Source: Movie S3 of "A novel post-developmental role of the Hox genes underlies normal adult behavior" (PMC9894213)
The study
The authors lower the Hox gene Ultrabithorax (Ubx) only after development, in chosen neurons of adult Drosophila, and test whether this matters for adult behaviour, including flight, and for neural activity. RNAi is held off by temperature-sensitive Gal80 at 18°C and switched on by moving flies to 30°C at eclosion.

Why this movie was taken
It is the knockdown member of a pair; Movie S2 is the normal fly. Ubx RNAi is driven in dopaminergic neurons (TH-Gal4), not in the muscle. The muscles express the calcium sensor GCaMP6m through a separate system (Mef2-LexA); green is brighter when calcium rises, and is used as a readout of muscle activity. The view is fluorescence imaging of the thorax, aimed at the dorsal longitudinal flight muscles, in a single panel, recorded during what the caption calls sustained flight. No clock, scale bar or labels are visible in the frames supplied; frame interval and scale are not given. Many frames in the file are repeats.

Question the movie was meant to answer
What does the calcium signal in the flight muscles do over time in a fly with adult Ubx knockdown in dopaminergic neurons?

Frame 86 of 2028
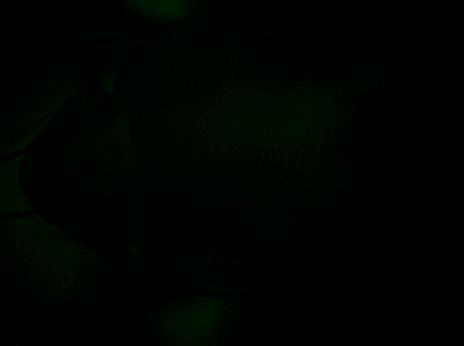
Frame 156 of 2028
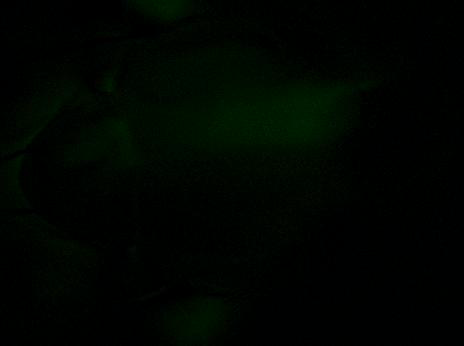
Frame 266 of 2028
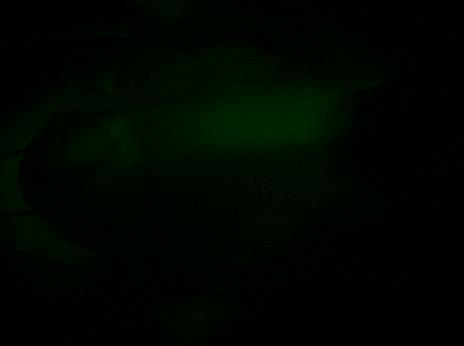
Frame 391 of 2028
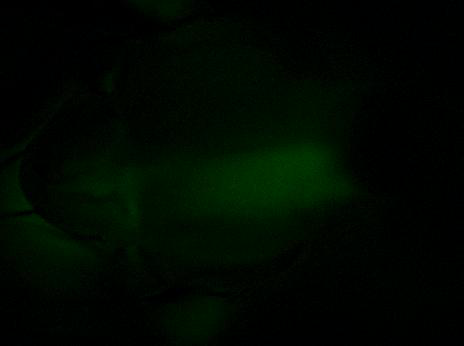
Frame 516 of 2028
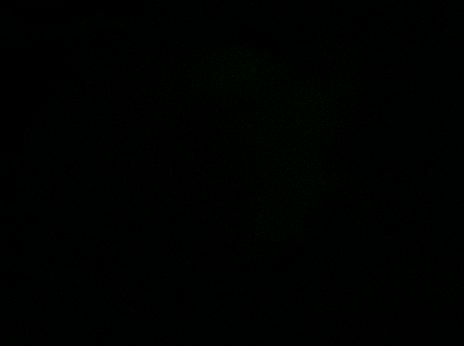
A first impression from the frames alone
Power-muscle calcium starts strongly but is not held: isolated whole-thorax bouts separated by long silences. Seen: all power muscles are bright together only at 13-37, briefly near 63-65, at 925-941, 1321-1405 and 1725-1781, and each bout collapses to near background. The 1321 and 1725 bouts also dim while still running (1321 to 1391, 1737 to 1781). Known: asynchronous flight muscle needs sparse but repeated motor spikes to keep calcium raised. Inference: the muscle and sensor can respond, but drive is not maintained, which would suit a defect upstream of muscle after adult Ubx knockdown in dopaminergic neurons. The notes on the companion normal fly describe calcium staying high throughout. A voluntary stop is still possible because wingbeats are not visible.

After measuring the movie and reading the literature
Flight-muscle calcium comes in short bouts
In one fly with Ubx lowered in adult dopamine neurons, calcium in all the flight muscles rises strongly but only in a few short bouts, whereas in the one normal fly filmed for comparison it stays high almost throughout; the paper already plots such bouts.

What is missing comes first. The movie records no wingbeats and no motor spikes, and the muscle is never stimulated directly. It cannot show why calcium falls. There is one knockdown fly and one control fly.

Fly power muscles are kept active by sparse repeated spikes, and their calcium follows spike rate and power. A fly that keeps flying should hold its calcium. The control does: its signal is high in 99.6% of kept frames. The knockdown fly's is high in 11%. All four muscle regions are bright together in six events: four longer bouts and two brief ones. Start level returns to 47-53 in 4 of 4 longer bouts, so bleaching is excluded and the muscle can still respond.

Two parts of the first reading needed narrowing. First, the fade. From first to last frame the drops are 22-44%, but bout ends may include the collapse. With ends trimmed they are 14, 17, 36 and 33%, against at most 11-15% in the control; with the first frame removed too, the short bouts drop only 8 and 10%. The fade is therefore secure in 2 of 4 bouts. In both it slows with time, which fits a start-up overshoot as well as falling drive. Second, the gaps are not silent. Of 31 events, 25 are not whole-thorax, and 22 of those are stronger in one medial dorsal longitudinal region than in the other. Near-black rest is also partly display clipping.

The best explanation is interrupted flight, consistent with the paper's maintenance defect. The main evidence against tying it to knockdown is Movie S1: the wild-type fly at 30C stops twice and restarts, while the TH fly stops once and stays stopped. Tethered flies interrupt flight for ordinary reasons, and one fly cannot settle this. For the knockdown reading are the paper's group data on shorter flight and its plotted muscle traces, where 2 of 3 knockdown and 0 of 3 control flies show bouts. The third knockdown trace is different: low and continuous.

The paper already has the result. Fig. 1I shows bouts with the same peak, sag and drop, and the text reports reduced flight muscle activity. Related dopaminergic manipulations also shorten flight, without muscle calcium in what I read. Bout peaks here are over half of control brightness, unlike the roughly tenfold fall in Fig. 1J, but display scaling is unknown.

What remains is a fade in two bouts of one fly, with an ordinary explanation available. The bouts are real, and they are the paper's own finding.

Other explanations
1. Ordinary stopping and restarting of a tethered fly (about 25%). For: in S1 the 30C wt fly folds its wings twice, about frames 135-180 and 495-532, and flies again each time; the 30C TH fly flies from about 15 to 437 and then stays folded. So 1 of 3 S1 comparison flies shows interrupted flight. Against: group flight duration is shorter with knockdown (Figs 1E, S2F); 0 of 3 control muscle traces break. Cannot be settled from one fly.
2. Start-up overshoot rather than declining drive, for the fade alone. For: fade slows in 2 of 2 long bouts; Fig. 1I sample 3 also sags then flattens. Against: drop of 36 and 33% exceeds any control window, including after onset. This is at least as likely as falling drive.
3. Muscle fatigue or calcium handling. Against: start level recovers in 4 of 4. Not excluded within bouts.
4. Bleaching, movement, saturation: rejected. Black clipping: affects rest level only.

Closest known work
Nearest: PMC9894213 (source, opened), same experiment; bouts plotted in Fig. 1I. Left as new: only the size of the fade in 2 long bouts of one fly, and that is visible in Fig. 1I too. PMC7647402 (passages opened): IP3R loss in dopaminergic neurons shortens flight bouts; different gene, and no deficit with adult-specific expression. PMC6110513 (passages opened): FMRFa receptor RNAi in adult dopaminergic neurons gives progressive loss of sustained flight; no muscle calcium in what I read. PMC5263198 (passages opened): review of normal flies; 5-20 Hz spiking keeps calcium rather constant in flight and calcium follows spike rate and power.

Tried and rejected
Claim that all four bouts fade beyond control: withdrawn after trimming bout ends. Bleaching, saturation, movement: rejected. Repeated frames: no identical kept neighbours. Matching the movie to a Fig. 1I trace by eye: none. Rest-level dip after bouts: dropped because of black clipping. S1 first viewed at nine frames, now measured in all kept frames by wing position: it counts against treating interruption as specific to knockdown.

